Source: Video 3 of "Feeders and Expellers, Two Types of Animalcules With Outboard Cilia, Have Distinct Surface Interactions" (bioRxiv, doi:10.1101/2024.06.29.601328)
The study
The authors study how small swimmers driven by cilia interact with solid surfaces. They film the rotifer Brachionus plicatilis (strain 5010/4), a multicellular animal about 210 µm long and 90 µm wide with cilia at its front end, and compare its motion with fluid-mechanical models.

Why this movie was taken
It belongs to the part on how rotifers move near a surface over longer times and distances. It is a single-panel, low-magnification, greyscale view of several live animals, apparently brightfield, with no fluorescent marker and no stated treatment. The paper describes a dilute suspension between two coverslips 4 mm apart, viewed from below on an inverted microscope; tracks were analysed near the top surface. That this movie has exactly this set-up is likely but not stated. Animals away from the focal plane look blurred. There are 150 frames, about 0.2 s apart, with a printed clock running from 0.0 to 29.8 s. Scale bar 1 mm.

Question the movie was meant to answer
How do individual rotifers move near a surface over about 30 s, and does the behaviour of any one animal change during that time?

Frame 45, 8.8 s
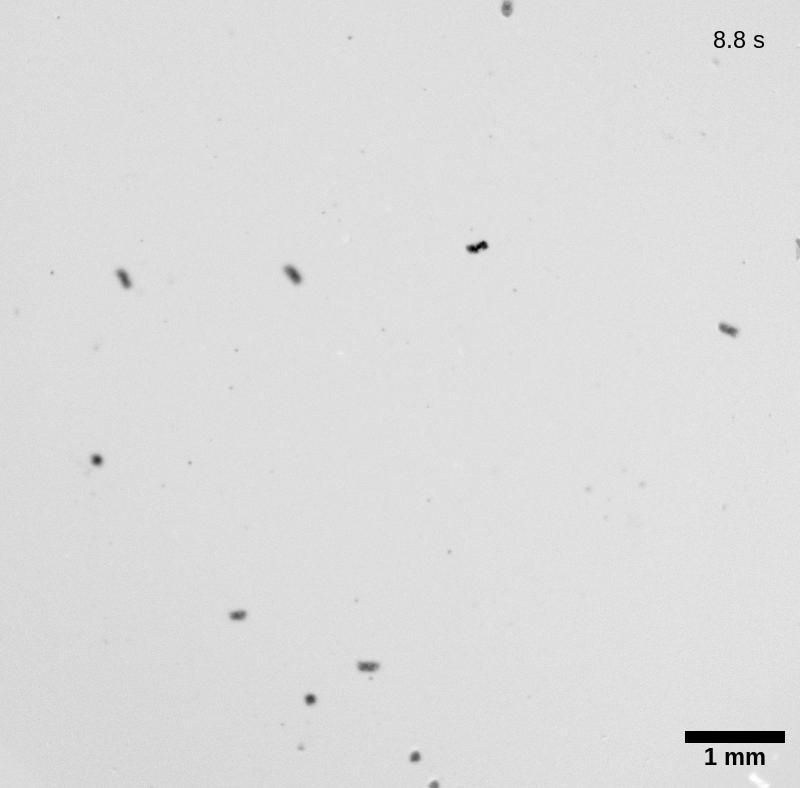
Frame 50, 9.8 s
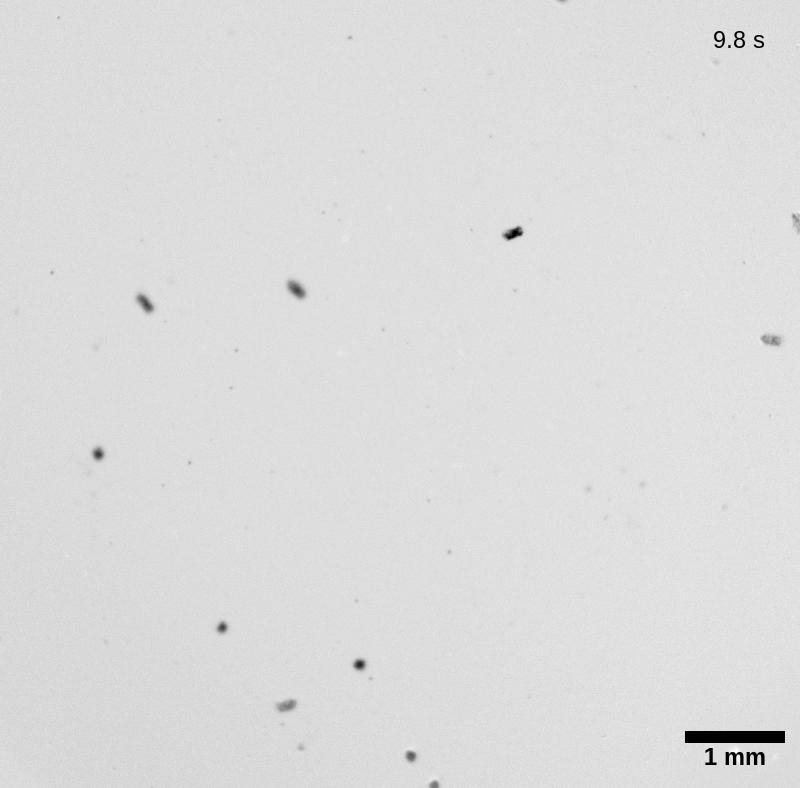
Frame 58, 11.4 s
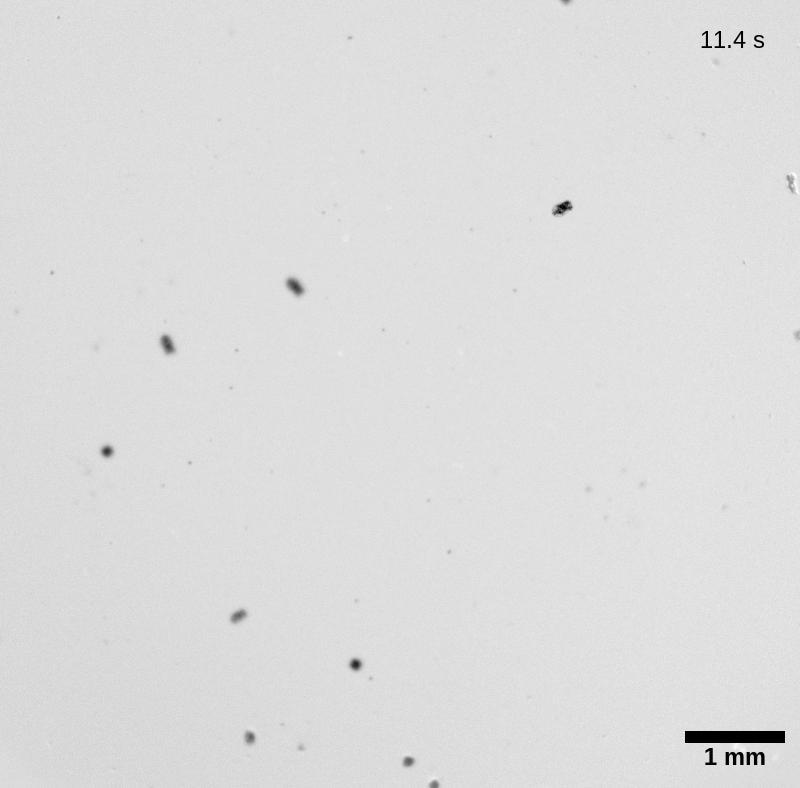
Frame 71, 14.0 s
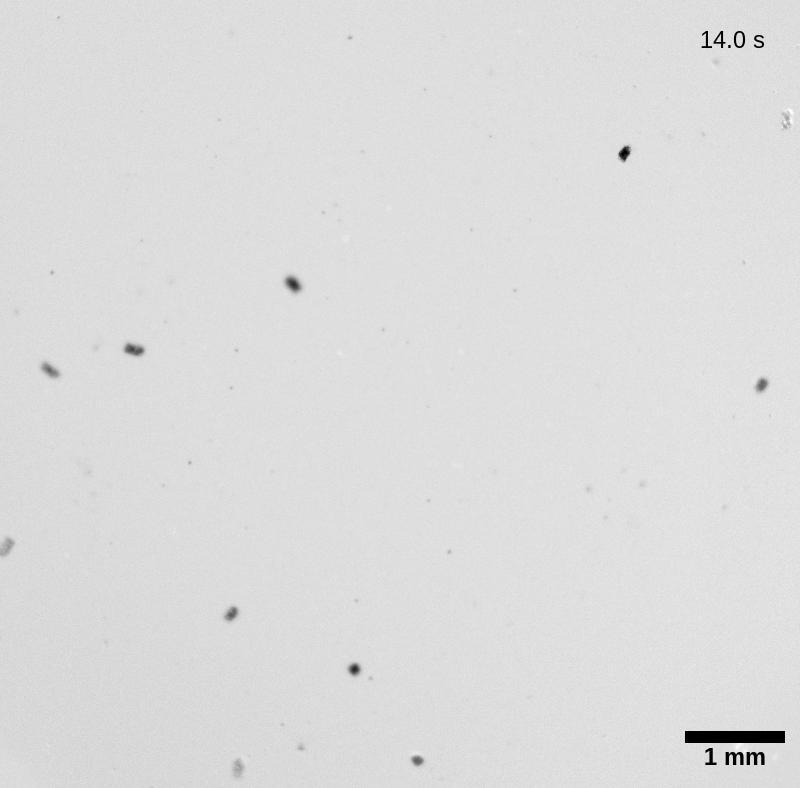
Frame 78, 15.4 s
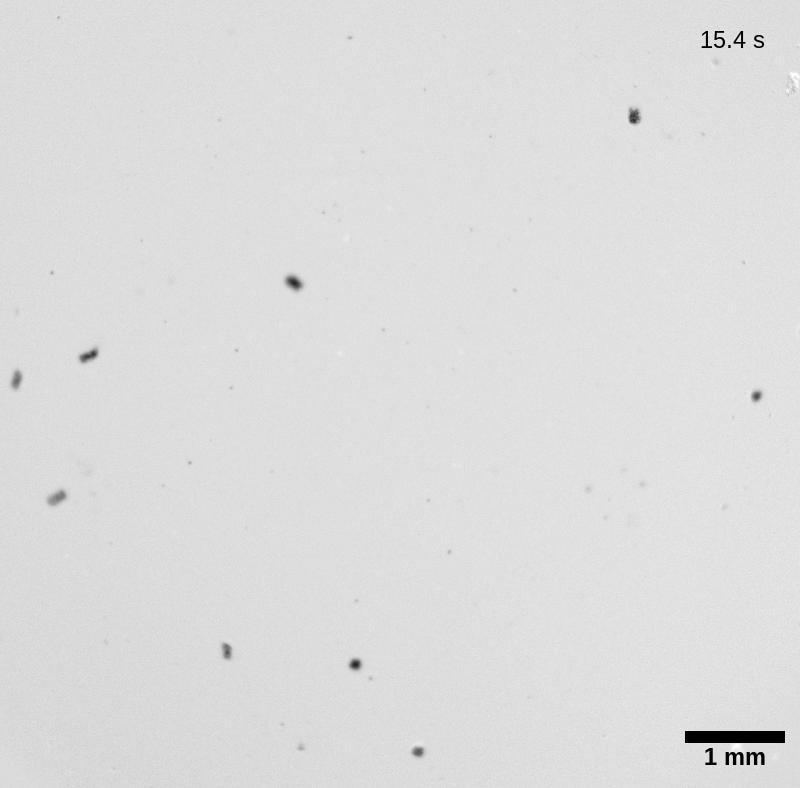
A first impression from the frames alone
Stretched-out stall is more fixed than upright holds and ends along the original heading. After swimming only about 0.4 mm from its 8 s hold site, this animal bends, stops while elongated and slips back slightly. From about 12.6 to 17.8 s its position changes by about 0.02 mm or less and its axis hardly turns, whereas upright holders wander in loops of 0.06-0.1 mm. It then leaves along roughly the heading it arrived with, unlike the frequent reversals after upright holds. Brachionus is known to attach temporarily by its foot. Inference: a rear anchor or adhesive thread, with the head still pulling forward, explains the fixed axis, the backward slip and the same-heading exit better than thrust pressing it on a wall. Paused beating or partial pitch remain possible.

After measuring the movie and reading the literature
A rotifer stalls while pivoting about its tail
In one of 20 stops measured in this movie, a rotifer near a surface lay tilted for about 8 seconds and swung about a fixed point at its rear end, as expected if it held on by its tail end and not by its head; the holding organ itself cannot be seen.

Not tested: nothing in this movie shows the foot, any glue, or the beating cilia, and there is one event only. What follows is a claim about where one animal was held, not what held it.

Rotifers near a coverslip usually stick head-on: they turn upright, press the ciliated end to the glass and spin. The source text describes only this form, and Fig. 2d and Video 2 show it. The first reader noticed one animal in Video 3 that stopped lying down and suggested a tail anchor.

The stop is real. The animal holds upright for 8 s, swims 0.4 mm, bends, stops within one frame, jumps back 80 µm, stretches forward and then settles. It is the only elongated stop among 20 slow episodes on 12 tracks. During frames 64-90 its position varies by 8 µm, against 29-50 µm for upright holders. Drift, splicing and visible debris are excluded.

Two parts of the finding do not hold. The axis does turn, swinging from about 29° to 52°. And leaving on the arrival heading is not special: only 4 of 11 upright holds clearly reverse, 2 of 11 barely turn, and the figure for this stall depends on whether the contact jump is included.

The swing itself gives a better test. Sideways shift and axis angle are tied at r = 0.993 with a pivot 70 µm behind the body centre, near the rear edge, and the same point is found in two separate windows. Rotating this animal's own image by computer about its rear, centre or head gave +7.9, 0 and -7.8 px; the real value is +7.0. A head pressed on the glass or an idle free body therefore fits poorly. No other window was as tight (0 of 17 slow, 0 of 83 swimming), but both controls are weak: upright animals look round, and travel loosens the fit. Some swimming segments gave positive links, and the early stall gave no pivot.

Which end is the head rests on continuity, arrival and exit direction. With that, I infer that the rear end was held, most likely by the extensible foot seen in Fig. 1c. A very short thread or unseen debris remains possible.

Foot attachment in Brachionus is recalled textbook knowledge, and attachment in B. rubens is cited in PMC9404713. New here is one measured rear pivot within data presented as head-on sticking. Its frequency, and any effect on Fig. 4, is unknown. High-magnification video of tilted stops, with beads, would decide it.

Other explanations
1. Head on the wall, body partly pitched (variant of the paper's trapping). For: the shorter, darker image suggests pitch. Against: a head pivot gives a slope of -7.8 px/rad in the known-answer test; observed +7.0. Survives only if the head is at upper left and the animal left tail-first at up to 390 µm/s. About 8%.

2. Paused or balanced cilia, floating free. For: beating cannot be seen. Against: rotation about the centre gives slope 0.0; the rear point stays fixed within a few µm for 5 s. About 4%.

3. Thread, mucus or unseen debris at the rear. For: stop and rebound look elastic; early rear-edge movement of about 50 µm. Against: the later pivot is at or inside the rear edge, and nothing is visible at the site. About 15%, within the 80% for rear holding.

4. Measurement link from body roll or blur. For: among free-swimming segments some give positive links (slope 13.7, r 0.90 in one; r 0.73 and 0.62 in others). Against: others are near zero or negative; 0 of 83 swimming windows are as tight, though travel itself makes those fits loose; the axial-slice test agrees. Roll of a bent body at rest is not fully excluded. About 8%.

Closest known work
- Source preprint 10.1101/2024.06.29.601328 (opened): nearest. Same species and run-and-stick motion; it reports head-on sticking only. Left as new: one tilted stop with a measured rear pivot.
- PMC9404713 (opened at key words): its reference list names Gilbert 2019 on attachment behaviour in Brachionus rubens. That paper was not opened. It shows that attachment is a recognised behaviour in a related species.
- PMC8376037 (opened at key words; no match for foot, attach, thread, mucus): aggregation in B. calyciflorus.
- PMC12854670 (search result only): attached versus swimming ciliates.
- Temporary foot attachment in Brachionus is recalled textbook knowledge, not checked in an opened paper. Ten searches, limited to open titles and abstracts, found no pivot measurement.

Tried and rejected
- Heading preservation as evidence: dropped. 2 of 11 upright holds turn by less than 25°, 4 of 11 by more than 120°, and the stall itself gives 0-6° or -42° depending on the window.
- "Axis hardly turns": rejected.
- Drift, splice, debris: rejected.
- Second elongated stall: 0 of 19 other episodes. Animals at the bottom edge looked rounded during their stops, apart from one blurred elongated view at f114.
- Pivot in f49-60: no conclusion.
- Slow ramp of speed at exit: not diagnostic, upright release is also gradual.
- Seeing the foot by averaging aligned frames: blur prevents it.
- Earlier idea that rear holding preserves heading and biases the turning statistics: withdrawn.

